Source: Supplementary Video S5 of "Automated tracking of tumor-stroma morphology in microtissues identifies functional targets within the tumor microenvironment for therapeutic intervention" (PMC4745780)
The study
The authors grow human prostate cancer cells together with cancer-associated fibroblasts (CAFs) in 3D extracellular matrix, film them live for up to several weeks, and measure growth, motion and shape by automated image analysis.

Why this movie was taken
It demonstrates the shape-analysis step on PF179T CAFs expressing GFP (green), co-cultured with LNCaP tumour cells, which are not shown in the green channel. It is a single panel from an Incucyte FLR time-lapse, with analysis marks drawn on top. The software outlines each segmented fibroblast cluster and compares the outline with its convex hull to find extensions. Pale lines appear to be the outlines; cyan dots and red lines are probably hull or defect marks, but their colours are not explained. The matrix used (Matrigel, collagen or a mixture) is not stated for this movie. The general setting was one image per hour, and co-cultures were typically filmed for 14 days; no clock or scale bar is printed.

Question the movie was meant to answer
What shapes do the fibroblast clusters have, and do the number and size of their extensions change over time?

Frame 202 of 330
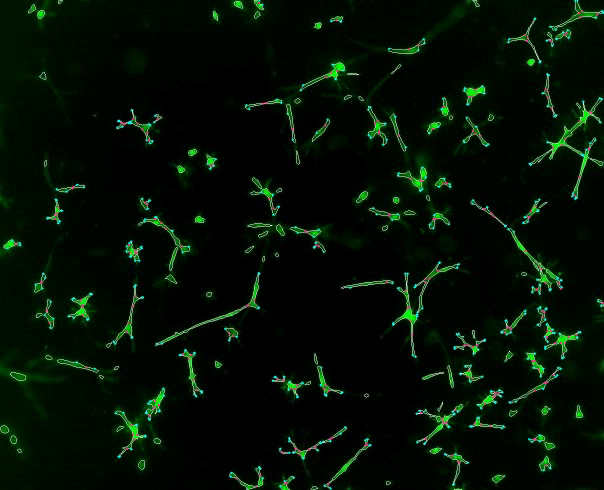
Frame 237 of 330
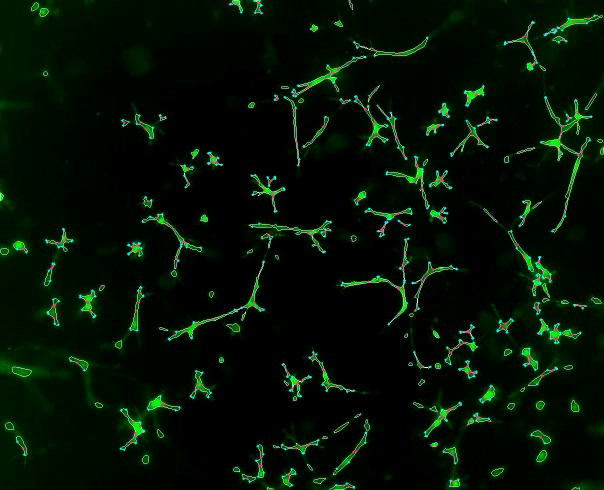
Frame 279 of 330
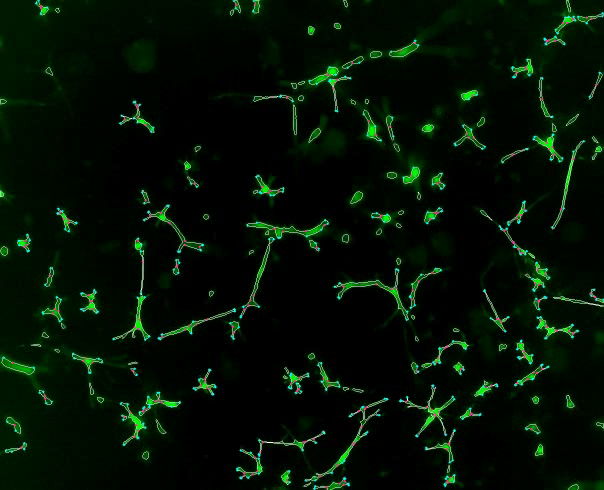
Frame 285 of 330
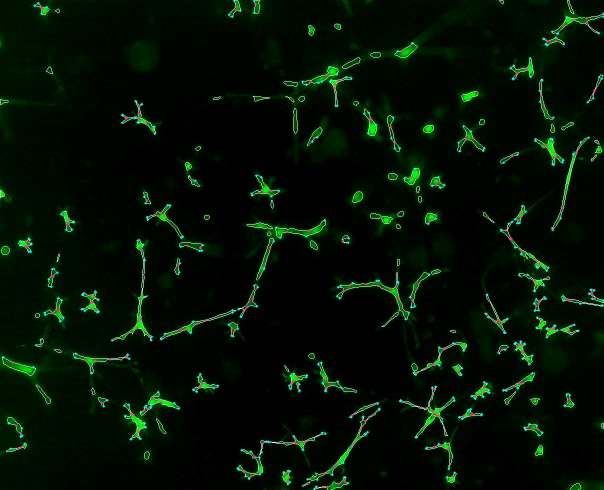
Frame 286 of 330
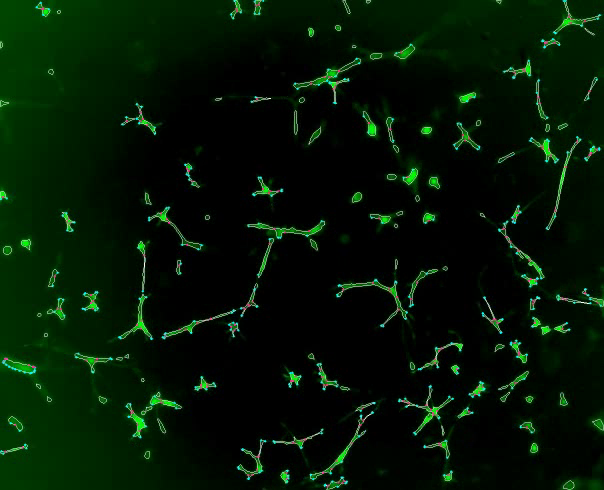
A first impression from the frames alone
An arm empties to a faint thread, its far end stays in place, and the same path refills dozens of frames later. Frames: the cell builds a long downward arm (198-226). By 236-237 its base has dimmed to a barely visible strand while a separate far piece stays outlined. A strand or far remnant remains through about 245-303. The neighbour's left end reaches the remnant near 283. At 311-330 a thick arm again follows nearly the same route to nearly the same endpoint. Inference: emptying an arm of cytoplasm may be separate from releasing its tip adhesion, so the thread or its matrix track could store direction. The software would score this as one extension lost and one gained. Alternatives: the two phases use different cells' processes, or the arm moved in depth.

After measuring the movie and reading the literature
The thinned arm was replaced, not refilled
In one event in one movie, a connective-tissue cell's arm thins to a faint thread anchored beside a tumour cluster for about 50 frames, then vanishes within one frame, and the arm that later lies along nearly the same line is a separate one that had already grown out beside it.

What cannot be tested here comes first: there are no depth stacks, no membrane or adhesion label, no collagen image and no cutting experiment. The account below describes one event in one field; cause and mechanism are open.

The first reader saw an arm empty to a thread, its end stay in place, and the same path refill. The thinning and the fixed end are real. In the unmarked version of the field, after drift removal, the arm's signal falls from 40 to 27 grey levels between frames 232 and 234 and to about 15 by 255. The dimming begins as the body moves up and away. A bright end stays within about 3 pixels from frame 245 to 291.

Refilling is not what follows. From frame 257 a second process grows 7-12 pixels to the right. The two lines are resolved together in 33, 21 and 9 of 46 frames at three heights, starting later farther from the trunk. Between frames 291 and 292 the old strand disappears at all three heights and stays absent in 10 of 10 following frames; its end loses 94% of its signal while trunk and new arm barely change. The thick arm at 311-330 is the second process.

Some measurements favour the first reader. The finished second arm lies within 0-5 pixels of the original line, so 'nearly the same route' is correct for the result. It reached that line by swinging over after growing on a displaced path. Straightening toward a shared target, tension, or a matrix track could each do this. The strand is also unresolved in a few frames, and its owner near the arched neighbour is uncertain.

By eye, both arms end beside the same LNCaP cluster and neighbouring fibroblast. The paper shows contact between these cell types, so a shared target is plausible, but one case cannot separate it from chance.

A search for path reuse was inconclusive. Lost fragments far from remaining signal returned about as often as displaced copies, and implanted reuse was detected. A pixel count, however, showed more return to lost places beyond 8 pixels, with few independent events.

The paper plots mean extension number and size and does not follow single arms. Abrupt loss of a narrow fibroblast process is known, as is path memory of whole cells on flat patterns. What remains is one example of an old tether and its replacement overlapping in time.

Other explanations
1. Same arm emptied and refilled: 0.03. Against: two simultaneous tracks, and the old one gone before the thick arm forms. For: final route within 0-5 px.
2. One arm going in and out of focus: 0.03. Against: two lines at once; trunk and new arm unchanged at 292. Part of the slow dimming may still be movement in depth.
3. Strand or new arm belongs to the arched cell on the right: 0.2. For: a faint link between strand top and that cell at 237-245. Against: the new branch is continuous with the left trunk from about 262. This would also defeat refilling.
4. A matrix track or tension line left by the first arm guides the second: 0.2. For: final convergence on the old line. Against: the arm grows for about 50 frames on a displaced line first; straightening between a trunk and a target would also give convergence. Collagen was not imaged.
5. Bright end is a separate small cell or fragment: 0.25; not distinguishable.
6. Old end absorbed by the neighbour rather than pulled back: open. The neighbour box rises by 1909 at the loss step, but 5 of 41 steps in that stretch are larger, so it is not evidence either way.

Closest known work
PMC10881163 (opened, keyword passages) is nearest: it states that fibroblasts make transient protrusions and abrupt retractions of a narrow trailing edge, often passively through adhesion release. Same: a thin process lost abruptly. Differs: 2D, mainly keratinocytes; no second arm to the same place.
PMC8257581 (opened, keyword passages): motile cells leave long-lived footprints and turn back toward visited areas. Same: path memory. Differs: whole cells on 1D/2D patterns; here the second arm does not grow along the first.
PMC6342997 (opened, keyword passages): cancer cells adhere to and move on elongate fibroblast protrusions in collagen. Differs: no arm loss or replacement in the passages read.
PMC9786993 (abstract only): migrasomes on retraction fibres; the label and resolution here cannot identify them.
Left as new: at most one example of a tether and a replacement arm overlapping in time.

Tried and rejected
Path reuse by pixel, s006: near remaining signal lost pixels returned less than never-used ones (0.157 against 0.344 at 1-3 px), but beyond 8 px they returned MORE (0.074 against 0.036; 0.040 against 0.019; 0.062 against 0.010; 0.018 against 0.009). This goes against my reading. The pixels are not independent and the farthest bins hold 17 and 1 returned pixels.
By fragment: all distances, s006 0.10 against 0.28 (447 fragments), s010 0.26 against 0.37 (222). Controls near moving edges are biased upward, so these are not evidence against memory. Farther out in s006: 4-6 px 0.107 against 0.121 (n=54, difference -0.077 to 0.055); over 6 px 0.061 against 0.037 (n=46, -0.017 to 0.072). 33 of 447 and 56 of 222 fragments did return by more than half; some may be focus changes. Implanted 30% reuse was detected (0.46 against 0.13; 0.49 against 0.04). Result: no clear population memory; a small effect is not excluded. Most fragments are short and the present event was not captured as one.
Annotated-to-raw frame matching by correlation (0.66) was not sharp; matching events at the same frame numbers was used.
Failed: first registration script, local landmark.

